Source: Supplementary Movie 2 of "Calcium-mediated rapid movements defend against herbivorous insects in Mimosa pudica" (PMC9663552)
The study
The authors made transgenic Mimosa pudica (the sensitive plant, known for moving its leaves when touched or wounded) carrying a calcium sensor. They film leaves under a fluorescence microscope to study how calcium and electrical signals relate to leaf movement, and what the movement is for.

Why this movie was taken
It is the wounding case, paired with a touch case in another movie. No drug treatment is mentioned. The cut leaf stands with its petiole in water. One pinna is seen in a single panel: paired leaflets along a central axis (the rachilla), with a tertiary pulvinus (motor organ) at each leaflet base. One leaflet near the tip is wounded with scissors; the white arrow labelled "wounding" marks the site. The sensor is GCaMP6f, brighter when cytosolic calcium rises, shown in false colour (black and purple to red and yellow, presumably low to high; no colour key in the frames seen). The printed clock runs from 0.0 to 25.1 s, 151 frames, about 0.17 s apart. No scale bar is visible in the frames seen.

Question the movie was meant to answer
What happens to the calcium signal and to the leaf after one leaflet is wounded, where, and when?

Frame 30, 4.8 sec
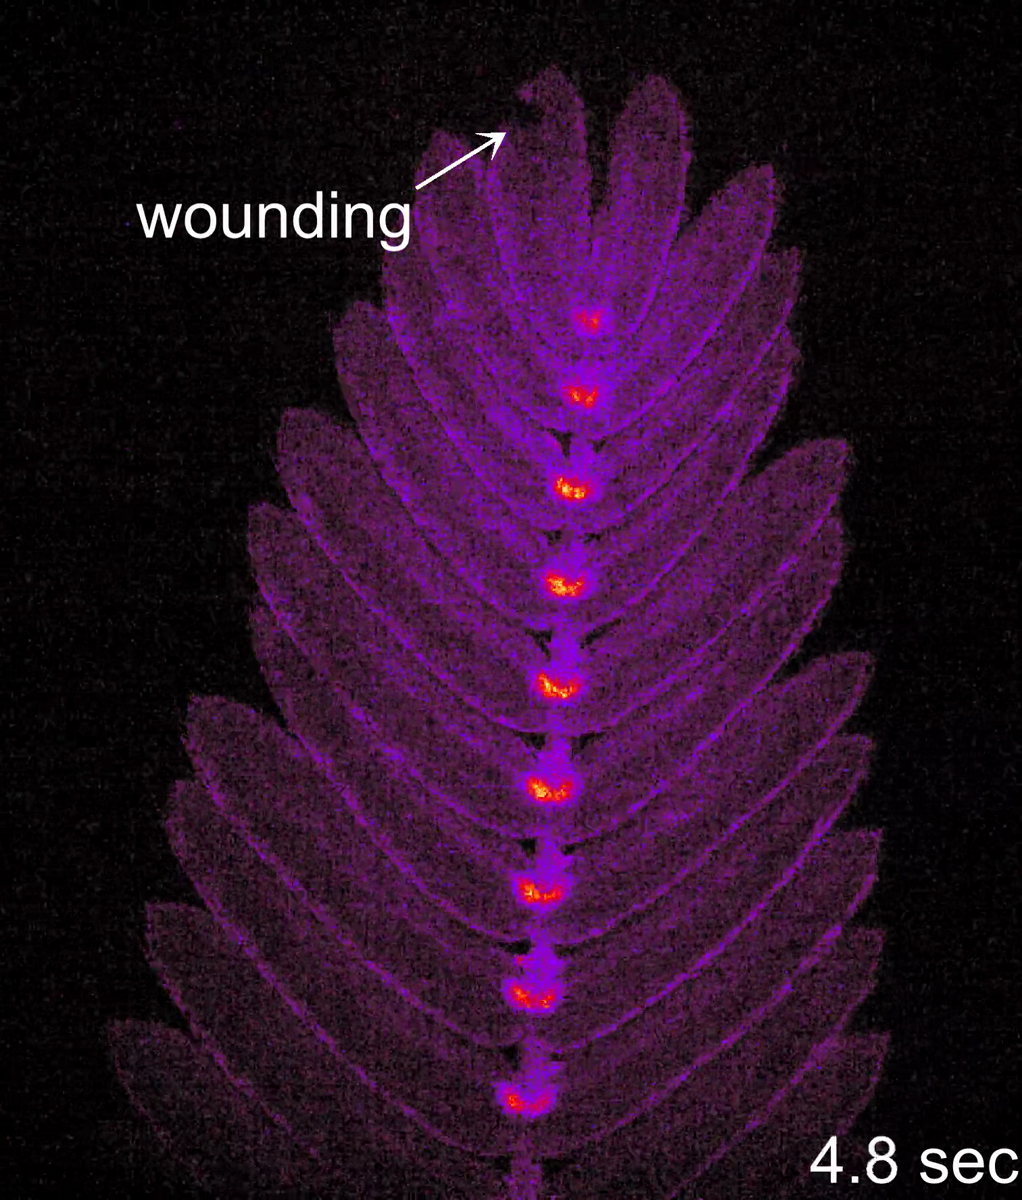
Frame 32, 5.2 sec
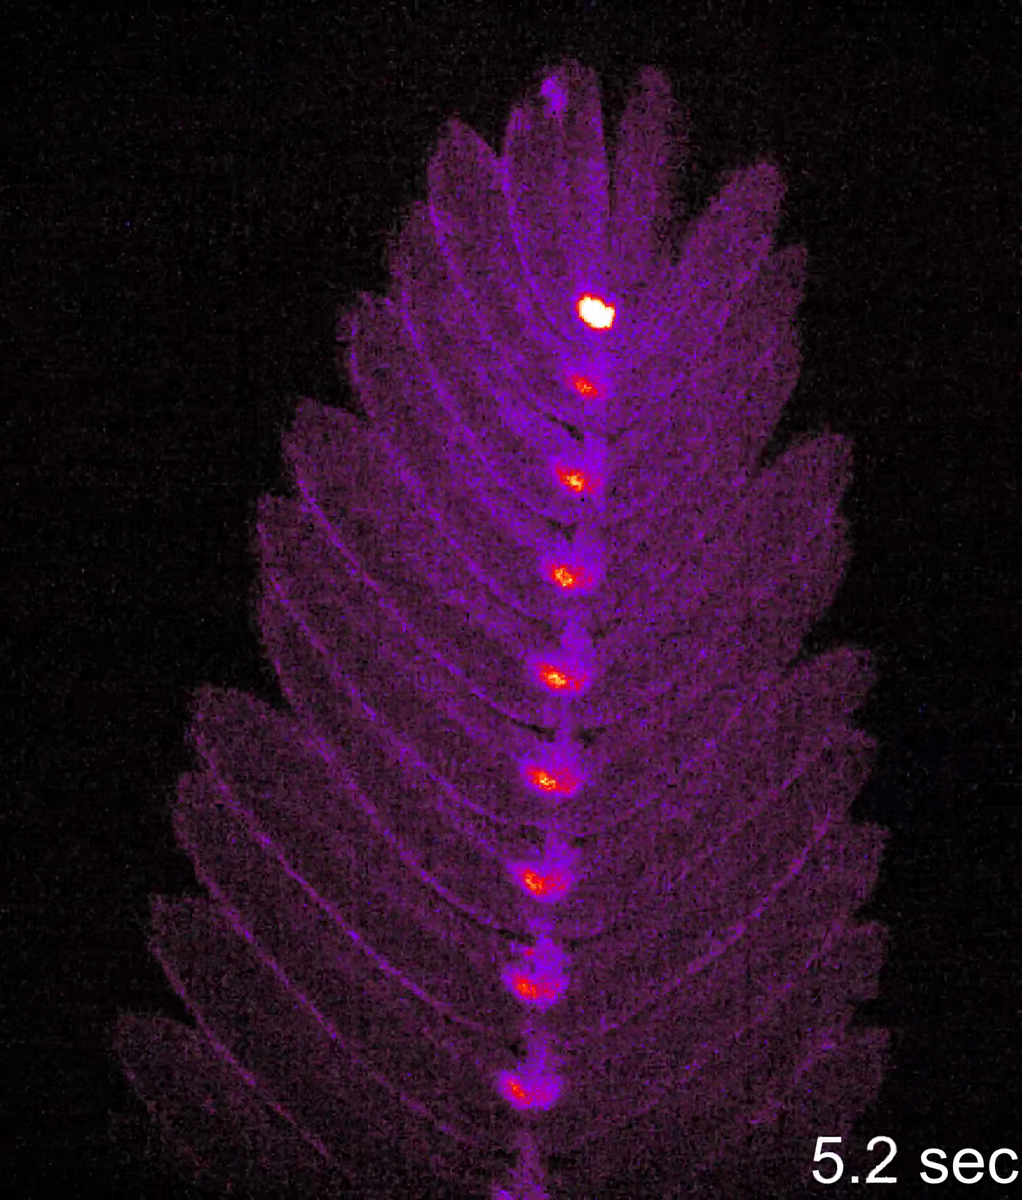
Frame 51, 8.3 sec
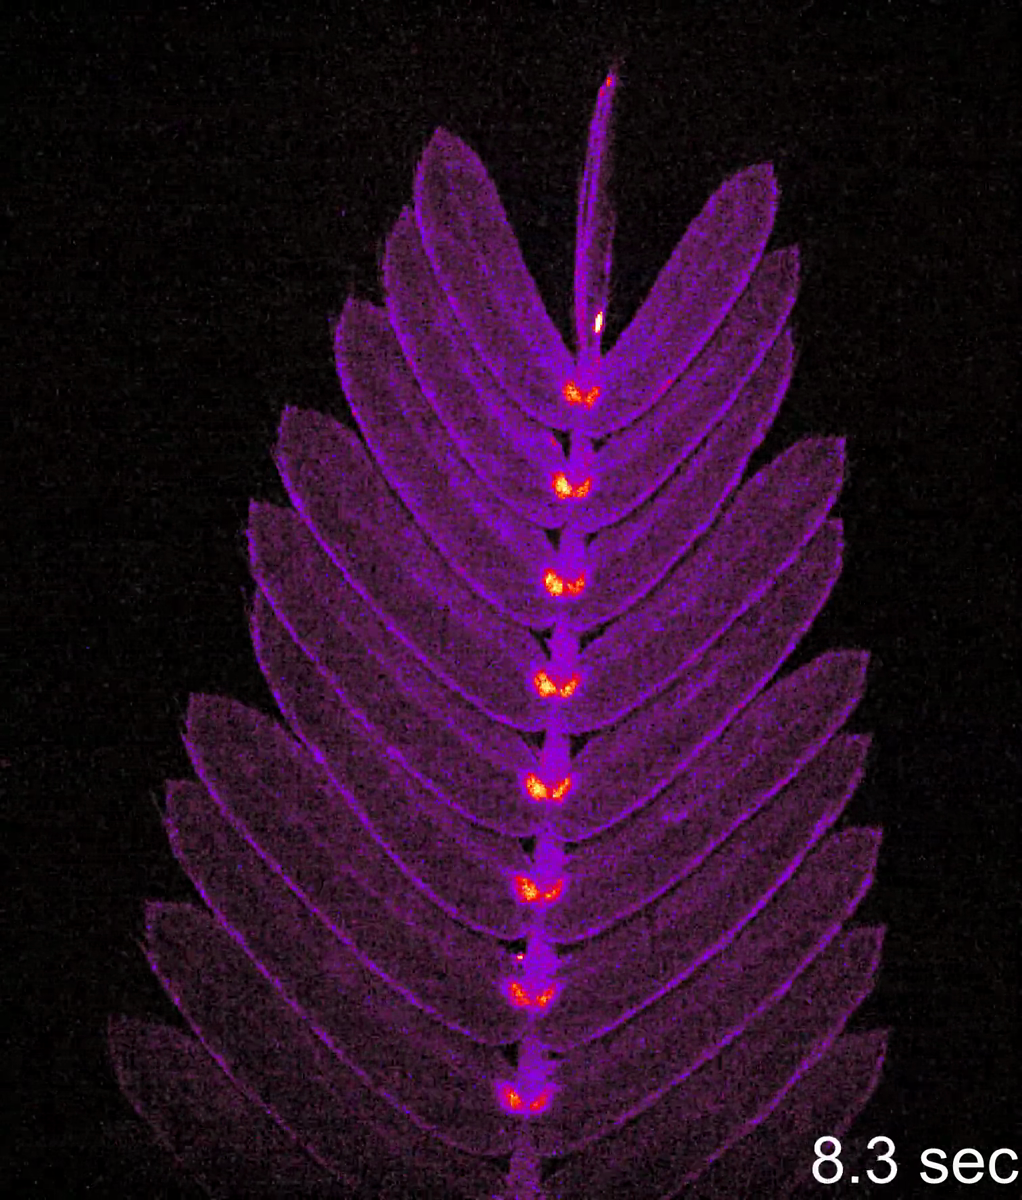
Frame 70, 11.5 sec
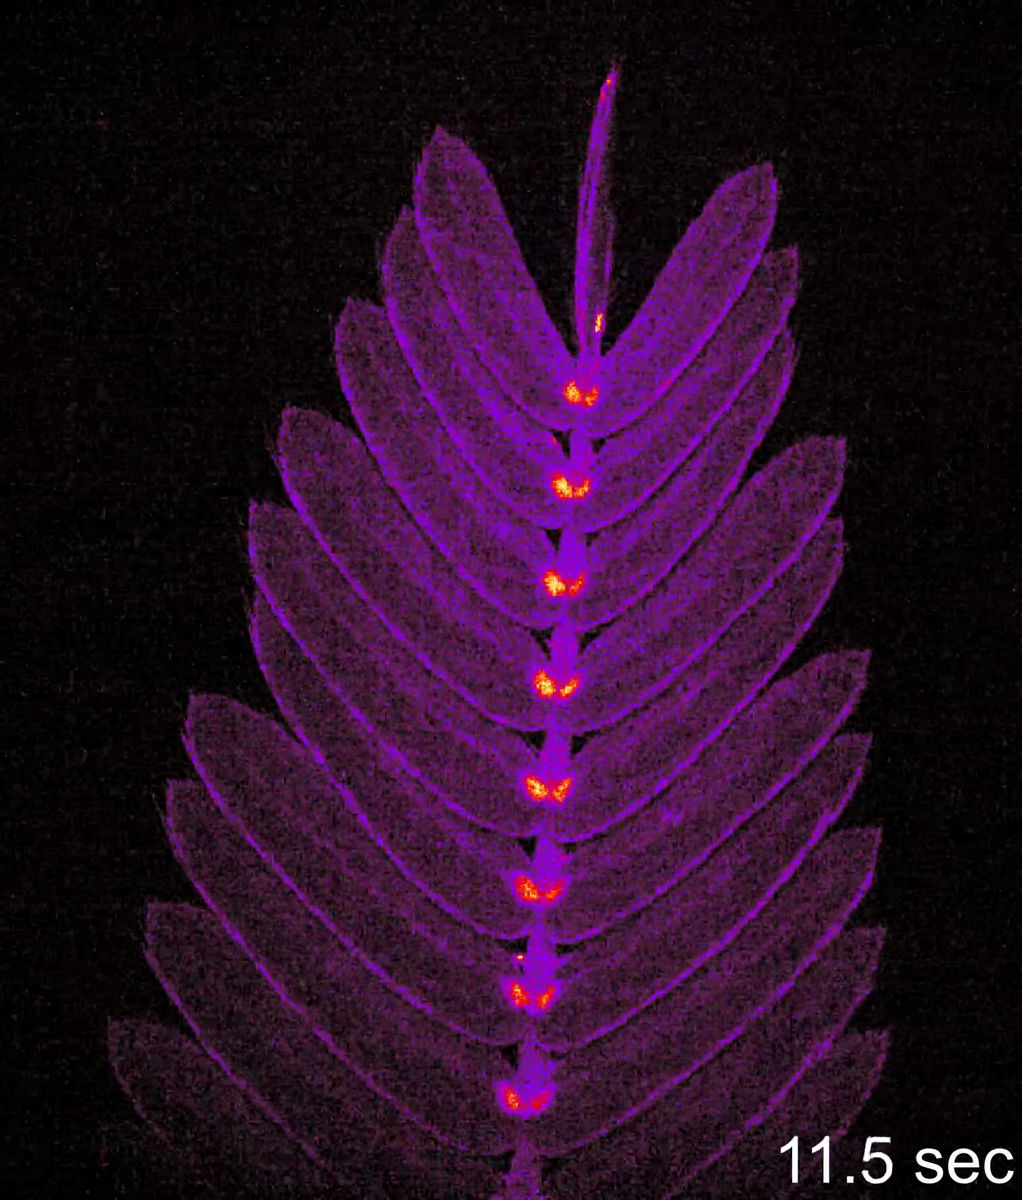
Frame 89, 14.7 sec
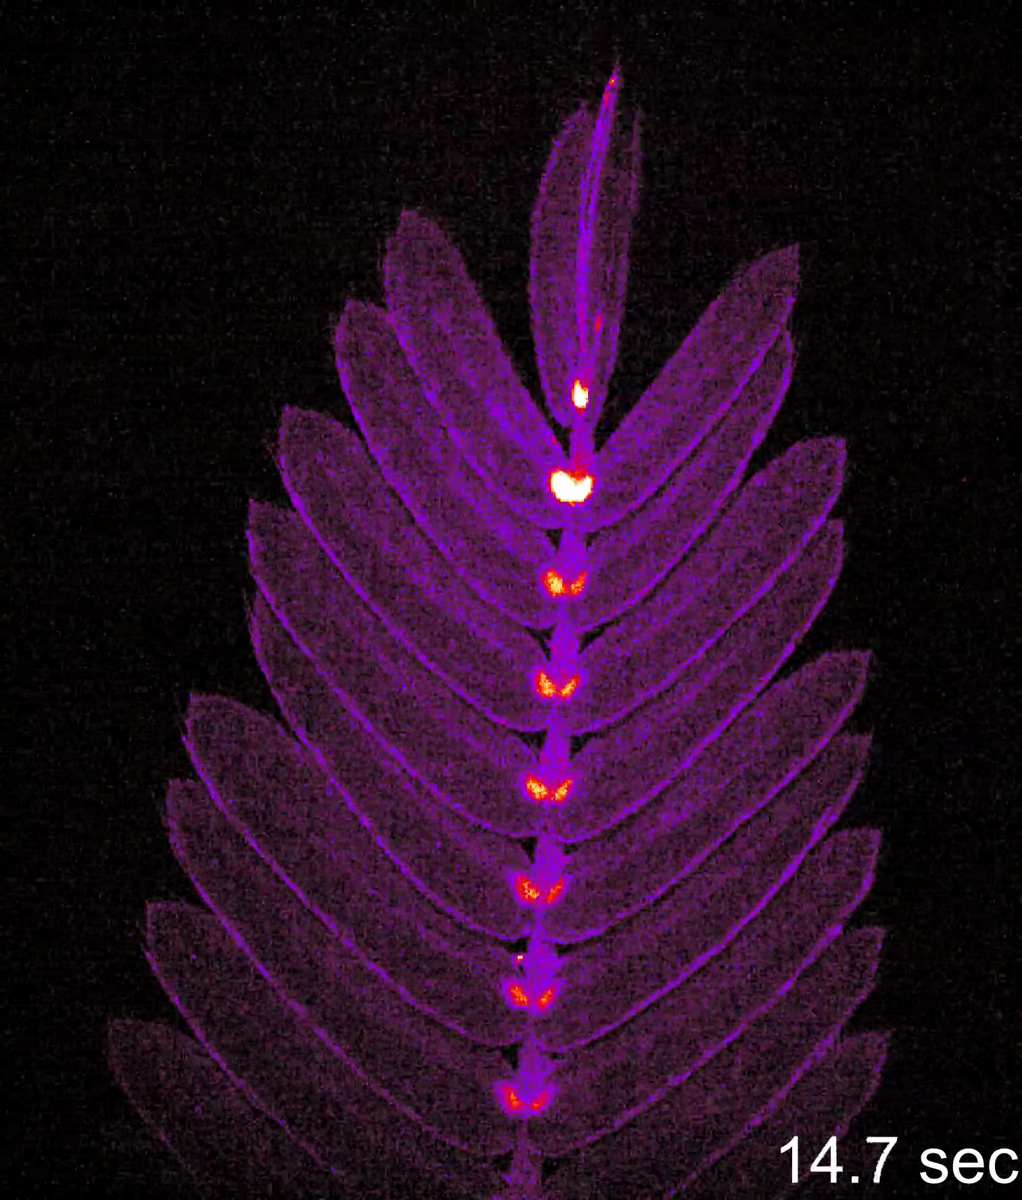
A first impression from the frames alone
Two-stage wound response: the terminal pair fires at once, then about 9 s of silence precede a fast wave toward the leaf base. Frames: the terminal pulvini saturate at 5.0 s, about 1 s after the cut begins. The second pair stays open at resting GCaMP6f until 14.0 s, and the remaining visible pairs then fire within about 3.5 s. Inference: one signal moving at constant speed cannot produce both the pause and the fast steps. The first closure may be a mechanical response to the scissors. The later wave may start when a slow wound signal reaches threshold in the rachilla. Established knowledge: Mimosa wounding evokes slow variation potentials as well as action potentials. The cut and the jerk overlap in time, so the two triggers are not separated here.

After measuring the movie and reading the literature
Cut leaflet pair folds first; others wait
In this one film of a cut sensitive-plant leaf, the cut leaflet and its partner fold within about a second while the next pairs stay open for nine seconds and then fold in a fast wave, probably because a slow signal from the cut must first reach the leaf axis; the length of the wait differs greatly between leaves.

No movie here separates cutting from handling, so the cause of the two stages is untested. The two stages themselves are real, in one leaf. The terminal pulvini saturate at 5.0 s, up to a second after the cut begins, and that pair folds. Pair 2 then sits at resting brightness until 14.06 s, after which pairs 2 to 9 (8 of 8) fire in order in 3.5 s. There is no ramp, splice or bleaching.

The first reader blamed the scissors for the early closure. The leaf is jerked 18.5 px in the frame in which the terminal pair fires, and nothing moves before stage two. Evidence against: Movie 5 is displaced more with no early firing; in Movie 8 the cut leaflet folds about 1.7 s into the film without a visible jerk; in Movie 9 the early folders are opposite the marked wound side. A fast signal from the cut remains possible.

The wait fits the source paper. Its vein calcium signal moves at 1.31 mm/s, pulvini fire about 7.5 s after wounding on average, and one example takes 17 s. The cut here is about 4.7 mm from the pulvinus. The wave then runs at about 3.9 mm/s, close to the published wound action potential, 4.27 mm/s, and in Movie 8 it is the first electrical peak, with the slow potential later. So the trigger is slow, not the wave. I could not see the vein signal in Movie 2, so this step is inferred.

Counts: a delayed wave occurs in 3 of 3 testable wound movies (about 17, 11.6 and 10.1 s), early local folding in 2 of 3, early pulvinar calcium firing only in Movie 2. Plotted delays in the supplements run from about 6 to 11 s. The pause is not universal: Fig. 3a shows several tip pairs folded 3 s after a tip cut, and after touch pair 2 follows in 0.83 s.

Fig. 1b displays both stages; the text I read does not name them. The nearest paper besides the source, PMC10198565, reports two electrical parts 10-25 s apart after cutting, but with different parts. What is left is one event in which a pulvinus pair fires without at once starting the rachilla wave. Contact-free wounding with electrodes on many leaves would decide. The finding is real and mostly ordinary.

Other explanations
1. Both stages come from the wound: a fast cut signal (over about 4.7 mm/s) folds the local leaflet, a slower one starts the wave. For: Movie 8 folding without visible jerk. Against: coincidence with peak jerk in Movie 2; no early firing in Movie 5. About 30%, not excluded. 
2. The delayed wave is itself the slow variation potential. Against: action-potential speed; Movie 8 electrodes place the slow potential later. About 5%. 
3. Later scissors contact triggers stage two. Against: position fixed to 0.2 px before frame 85. About 3%. 
4. The first signal is blocked or delayed at pair 2 and resumes. For: touch also has a short lag (pair 1 fires at 5.17 s, back-extrapolated wave start 5.89 s). Against: flat for 9 s. About 7%. 
5. Splice, bleaching, focus or display artefact. Against: even clock, no jump in frame differences, flat baselines, 9 of 9 pairs on one scale. Under 2%.

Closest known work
Nearest: PMC9663552 (source, opened): same slow vein signal, pulvinus, then fast rachilla wave, and Fig. 1b displays both stages. Left as new: only the explicit timing of the gap (9.04 s, flat) and that the terminal pair fires without immediate spread. 
PMC10198565 (opened, passages): in 5 experiments cutting Mimosa leaves gave an action potential, then a variation potential 10-25 s later. Same: two-part response to a cut with a long gap. Differs: there the first part propagates and the second is slow; here the first is local and the action-potential-type wave is second. 
PMC7284940 (opened, passages; review): tertiary pulvini are touch-sensitive; Houwink's action potential, variation potential and a quicker unknown signal on cutting a pinna. Differs: larger organ scale, no calcium imaging. 
PMC11516152 and PMC5601289: abstract openings only; general background.

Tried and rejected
Slow ramp at pair 2 or rachilla before 14 s: none. Travelling signal in the folded leaflet of Movie 2: none found; this test was not shown able to detect one in an edge-on leaflet, so it does not count as evidence of absence. The diagonal in the Movie 5 kymograph is the authors' drawn yellow arrow; timing was checked against frames. The apparent second rise of pair 1 at 14.4 s is pair-2 leaflets folding over the region; the tight spot fell from 220 to about 125, with one pulvinus visible, so refractoriness is untestable. Pulvinar calcium in the early-folding leaflet of Movie 8: no clear rise, seen from the lower side. Movie 8 duplicates about half its frames, so times were taken from the printed clock by interpolation.

